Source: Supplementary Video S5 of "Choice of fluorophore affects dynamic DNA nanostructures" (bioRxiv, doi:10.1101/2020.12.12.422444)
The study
The authors enclose a pH-responsive triple-stranded DNA (tsDNA) in surfactant-stabilised water-in-oil droplets, together with a cholesterol-tagged single-stranded DNA (ssDNA) handle that sits at the droplet periphery and can base-pair with the tsDNA. They test whether dyes attached to the strands alter this pairing. The system is cell-free.

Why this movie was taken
It is a representative time series from the experiments in which pH is changed inside droplets by light. The droplet starts at pH 8 and contains Cy5-labelled tsDNA, unlabelled ssDNA and NPE-caged sulfate, which releases a proton when illuminated at 405 nm (50 s of illumination). Red is Cy5 on the tsDNA (excitation 647 nm); the ssDNA handle carries no dye and is not visible. Single panel, confocal microscopy. The printed clock runs from 0 to 55 s over 12 frames, about 5 s apart if evenly spaced. Scale bar 20 µm.

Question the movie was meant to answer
Does the distribution of the labelled tsDNA in the droplet change during light-triggered proton release, and if so, when and how?

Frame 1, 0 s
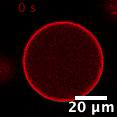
The system is a cell-free aqueous compartment, a droplet about 50 µm across, bounded by a surfactant layer against the oil. Cholesterol tags should anchor the ssDNA handles in that layer, facing the lumen; the handles carry no dye, so only the Cy5-tsDNA reports. In a closely related construct, a hairpin duplex is wrapped at acidic pH by a third strand held through Hoogsteen bonds; at basic pH the triplex weakens, and a handle that binds the hairpin loop can then open the duplex and hold the strand at the periphery (PMC8233306). Acidification should favour refolding of the triplex, which competes with the handle and could free the tsDNA to diffuse into the lumen. The 405 nm light will uncage protons to test this, and the attached Cy5 might itself shift the balance between folded and handle-bound states.

At the start, nominally pH 8, the tsDNA is concentrated at the periphery: Cy5 forms a thin, continuous rim, while the lumen carries a fairly even signal about a quarter as bright, probably an unbound pool plus some out-of-focus light. This fits open tsDNA paired with the handles. The rim alone cannot exclude nonspecific adsorption, although in the related droplets none was seen when the handle was left out (PMC8233306). Release on acidification would argue for a pH-sensitive attachment.

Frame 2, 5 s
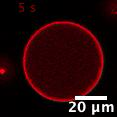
The tsDNA stays attached to the periphery over these 5 s: the Cy5 rim is as continuous and about as bright as before, and the lumen has not visibly brightened. Diffusion is unlikely to be hiding a large release, because a short DNA complex should spread through a lumen of roughly 25 µm radius within several seconds. Most handle-tsDNA pairs therefore probably remain intact.

The frames do not show when the 405 nm light came on. If it is already on, the protons released so far may have been absorbed by the buffer, leaving the pH above the range where the third strand refolds, or refolding and strand release may simply lag behind acidification. The steady rim also argues against rapid Cy5 bleaching so far.

The compact Cy5 spot outside the droplet, where there was a diffuse glow before, is probably a small neighbouring droplet or aggregate moving into focus. With oil in between, it is not evidence of tsDNA leaving this droplet.

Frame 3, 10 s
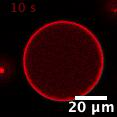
The tsDNA is still held at the periphery at 10 s. The Cy5 rim remains continuous with no convincing loss of brightness, and the lumen is as dim as before. The handle-bound population has therefore not visibly shifted. The slight shift of the droplet's upper edge is drift of a few tenths of a micrometre, since the droplet's radius has not changed.

This strengthens the case against early release, because strands freed in the first 5 s would have had time to diffuse across the lumen. DNA leaving a thin shell is diluted in a volume this large, but the starting lumen is so dim that losing even a tenth of the rim pool should brighten it by roughly a tenth, and it is within about 2% of its starting level. Any release so far is therefore probably only a few percent of the bound pool. If uncaging is under way, the pH is probably still above the triplex-folding range, or detachment is slow. Handle pairing that is insensitive to the pH change also remains possible.

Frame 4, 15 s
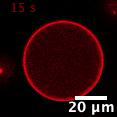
The tsDNA remains bound at the droplet periphery at 15 s. The Cy5 rim is still continuous and about as bright as before, with no convincing gain in the lumen and no inward-spreading gradient beneath the rim that would suggest strands leaving it.

If the full 50 s of illumination falls within this 55 s movie, the 405 nm light must have come on by about 5 s, so protons should have been accumulating for at least 10 s. In other work, 2-nitrophenylethyl-type cages release their proton well within a second of absorbing light, so the chemistry of uncaging is unlikely to cause the wait. More probably, the accumulated light dose has not yet overcome the buffer, or handle-tsDNA pairs come apart slowly even once folding is favoured. Pairing that the pH change cannot disrupt, perhaps stabilised by Cy5, would look the same so far.

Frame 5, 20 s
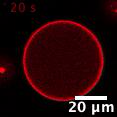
The tsDNA still sits mainly at the droplet periphery at 20 s. The Cy5 rim is unbroken and no weaker than at the start anywhere along its upper arc, and the lumen is as dim as before, so neither pool shows release.

If the illumination falls entirely within the movie, at least 15 s of uncaging has now passed without an obvious shift. A delay followed by release remains possible. In related droplets, Cy5-tsDNA moved between periphery and lumen around pH 6, and once paired with its handle it needed a substantially lower pH to let go (PMC8233306). Starting from pH 8, protons could therefore accumulate with little effect until the buffer has been titrated far down. Rebinding could add to the lag, because a strand that lets go beside a dense layer of handles may be recaptured before it diffuses away. A later, coordinated loss from the rim with a rise in the lumen would favour these explanations; a rim that persists through the whole illumination would favour pairing that the acidification cannot undo.

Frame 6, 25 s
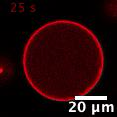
The tsDNA stays bound at the periphery at 25 s, and the Cy5 rim is unbroken and as bright as at 20 s. The lumen has risen by about 5% over its earlier level, evenly in every quarter of the droplet. This is small, but it is the first value outside the earlier scatter.

It could be a trickle of strands leaving the handles, quickly mixed by diffusion. The rim has not dimmed to match, however, so a slightly brighter Cy5 is as likely: in related droplets Cy5-tsDNA fluorescence increased on acidification, which the authors attributed to the dye's pH sensitivity (PMC8233306). A small imaging change is also possible.

If the whole illumination falls within the movie, at least 20 s of uncaging has now passed, close to half the light dose, and few handle pairs can have opened for good. Either the buffer still holds the pH above the range where the triplex displaces the handle, or handle pairing outcompetes folding even as protons accumulate, perhaps with help from Cy5. This movie carries no pH reporter, so the two cannot yet be separated.

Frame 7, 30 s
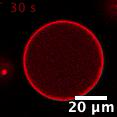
The tsDNA remains mostly bound at the periphery at 30 s. The Cy5 rim is unbroken, and although its upper-left arc looks a little thinner, that is within the earlier fluctuation. The lumen continues its slow, even rise and is now about 8% brighter than at the start, so a small exchange from the handle-bound to the free pool may have begun. Because the rim is no dimmer than at the start, brightening of Cy5 as the lumen acidifies could produce the same small rise.

If the whole illumination falls within the movie, at least half the light dose has now been delivered. The steady creep in the lumen is what slow acidification toward the folding range could look like, but it is too small to exclude handle pairing that withstands the acidification.

The bright Cy5 body outside has moved about 2 µm closer while the droplet stayed put, so it is probably a small droplet or aggregate carried through the oil, and its movement says nothing about tsDNA release.

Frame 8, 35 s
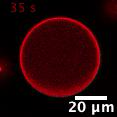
The tsDNA is still mainly at the periphery at 35 s, but the pattern has changed: along the lower periphery the sharp Cy5 rim has softened into a band about 4 µm wide that fades into the lumen, while the outer edge stays defined and the rim elsewhere is still thin and bright. The lumen, including its centre, is about 15% brighter than at the start, continuing its slow rise. Early detachment, as triplexes refold and give up the handles, would raise the lumen in this way.

The softened band is weaker evidence. Its total Cy5 signal is roughly a third greater than that of the same stretch of rim at 30 s, whereas strands leaving the rim should spread the same signal inward. Short free strands should also cross such a band in under a second instead of lingering there. The droplet has moved about 3 µm since 30 s, so a tilt, a focus change or motion during the scan, catching slanted interface on one side, is the more likely cause of the band. Any net release is therefore still small. Continued rim loss with a brightening lumen would settle it.

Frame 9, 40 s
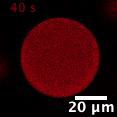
The tsDNA has now let go of most of its handles. Within 5 s the sharp Cy5 rim has collapsed around the whole periphery and the lumen has doubled in brightness, evenly to its centre. Bleaching cannot fill the lumen, and refocusing toward the droplet's cap should have shrunk the outline, which is almost unchanged, although a small focus shift may add blur. Most likely, protonated third strands are refolding the triplex and the tsDNA is giving up the handles.

This rules out pairing that the acidification cannot undo, if protons are indeed the cause. It also makes it more likely that the slow lumen rise since 25 s included a little early release. A long hold followed by abrupt loss fits a buffer titrated down to the folding range, though pH is not measured here. The droplet itself has hardly moved since 35 s, so the loss of the rim does not come with displacement.

A broad, dimmer Cy5 band persists inside the edge, thickest along the lower sides. Because free strands should even out within seconds, it suggests that release is still finishing there, perhaps with some recapture by handles, although slanted interface could still broaden it on that side.

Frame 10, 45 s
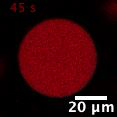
The tsDNA has now left the handles almost completely and mixed through the droplet. The broad Cy5 band that persisted inside the edge at 40 s is gone, the lumen has brightened by a further quarter to about three times its starting level, and its signal is nearly even from centre to interface. The loss of the band as the lumen gains fits the last bound strands being released. Since the outline is almost unchanged apart from a small sideways drift, shrinkage has not concentrated the dye.

The lumen has gained about twice what the original rim signal would supply if simply spread through the volume. Cy5 may therefore have become brighter as well as relocated, as reported on acidification in related droplets (PMC8233306), or crowding or clipped signal may have made the rim look dimmer than its true content.

Free strands should cross this lumen within seconds, so the pace of the transition, most of it within 10 s, was probably set by unbinding or by how fast the pH crossed the folding range. Little recapture seems to be occurring, as expected if tsDNA stays folded and unavailable to the handles.

The handles carry no dye, so handles leaving the interface together with tsDNA would look the same. A small bound remainder could also be hidden by the bright lumen.

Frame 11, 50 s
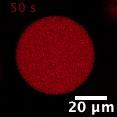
The tsDNA has reached a new steady distribution, free in the lumen. Between 45 and 50 s the Cy5 signal stays almost even from centre to interface and about equally bright, and no rim re-forms, although the whole droplet has drifted by roughly 2 µm. The redistribution was therefore essentially over by 45 s, with most of the visible change falling between 35 and 45 s.

A plateau is expected once the pH has passed through the folding range: further protons would have few handle-bound strands left to release, and refolded tsDNA should not rebind. It also argues against a passing focus change as the cause of the rim loss.

The movie still lacks a control for 405 nm light without caged protons, and it does not test whether raising the pH would restore attachment. In related droplets, adding base attached the same kind of strand to the periphery and adding acid released it again, without light (PMC8233306).

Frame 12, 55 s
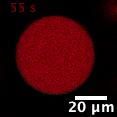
The tsDNA remains free in the lumen at 55 s. The Cy5 signal is still nearly even from centre to interface and about as bright as at 50 s, with no rim re-forming, so net release has ended and rebinding is not detectable. The 50 s of illumination may have finished by now, although the frames do not show when it began. If it has, the lack of return fits released protons staying in the droplet and keeping the triplex folded, because uncaging is irreversible.

The movie's answer is therefore a delayed, switch-like redistribution: the tsDNA was held at the periphery through 30 s while the lumen brightened by less than a tenth, was still mainly there at 35 s, had mostly detached by 40 s, when the lumen had made about two-thirds of its final gain, and was mixed through the lumen by 45 s. Cy5 on the tsDNA evidently does not prevent release from an unlabelled handle here. Whether it shifts the pH needed for release requires comparison with other labelling combinations and a pH readout.

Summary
A cell-free droplet about 50 µm across holds Cy5-tsDNA, which can either fold into a triplex or open and pair with cholesterol-anchored ssDNA handles at the periphery. Alkaline pH should favour the open, handle-bound state; protons released from NPE-caged sulfate should favour folding and release. From 0 to 30 s the tsDNA stayed at the periphery as a thin Cy5 rim around a dim lumen, which crept up by about 8%, mostly after 20 s. At 35 s the rim was still bright but broadened along the lower periphery, and the lumen was about 15% above its start. By 40 s the rim had collapsed all round and the lumen had doubled again, with a dimmer band left inside the edge. By 45 s the tsDNA was nearly evenly mixed at about three times the starting lumen brightness, and it stayed so to 55 s without a rim re-forming. The long hold and abrupt loss probably reflect buffer being titrated to the folding range; in related droplets the switch lay near pH 6, and lower still for strands already paired with handles (PMC8233306). Triplex refolding and pH were not measured, and the droplet outline barely changed, so shrinkage did not concentrate the dye.

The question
Yes: the labelled tsDNA moves from the periphery to the lumen. It is held through 30 s, still mainly bound at 35 s, mostly detached by 40 s (about two-thirds of the lumen's gain) and mixed by 45 s. The movie answers clearly whether and how the distribution changes; the 0, 35, 40 and 55 s frames show it best. It answers "when" only partly, because light onset is not shown and sampling is about 5 s. It does not by itself prove that protons caused release, since there is no light-only control or pH readout. Nor can one labelling combination show whether Cy5 alters pairing.

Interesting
First, the main release follows a hold of at least 30 s and takes about 10 s. This could mean buffer titration followed by cooperative refolding, or slow unbinding. The delay after the clock starts is certain, its cause only probable. Varying buffer strength and light power with a pH dye inside would separate these.

Second, the lumen gained about twice what the rim signal could supply if evenly spread. Cy5 may brighten on acidification, as suggested for related droplets (PMC8233306), which would also explain part of the slow rise from 25 s; clipped or crowded rim signal is an alternative. If so, lumen brightness alone would misstate the bound fraction. A handle-free droplet under the same light would test this.

Third, the droplet stayed nearly still until 30 s, jumped about 3 µm by 35 s, did not move while most tsDNA let go between 35 and 40 s, then drifted again, about 6 µm in all. Release itself is therefore an unlikely driver. Acidification can raise interfacial tension in droplets with a pH-sensitive surfactant (PMC7692103), so a pH effect is possible, but oil flow or stage drift is simpler. The jump coincides with the one-sided broadening of the rim, whose total signal rose there instead of falling, so that broadening is probably tilt, focus or motion more than local release. Fast z-stacks of many droplets, with and without caged acid, would decide.

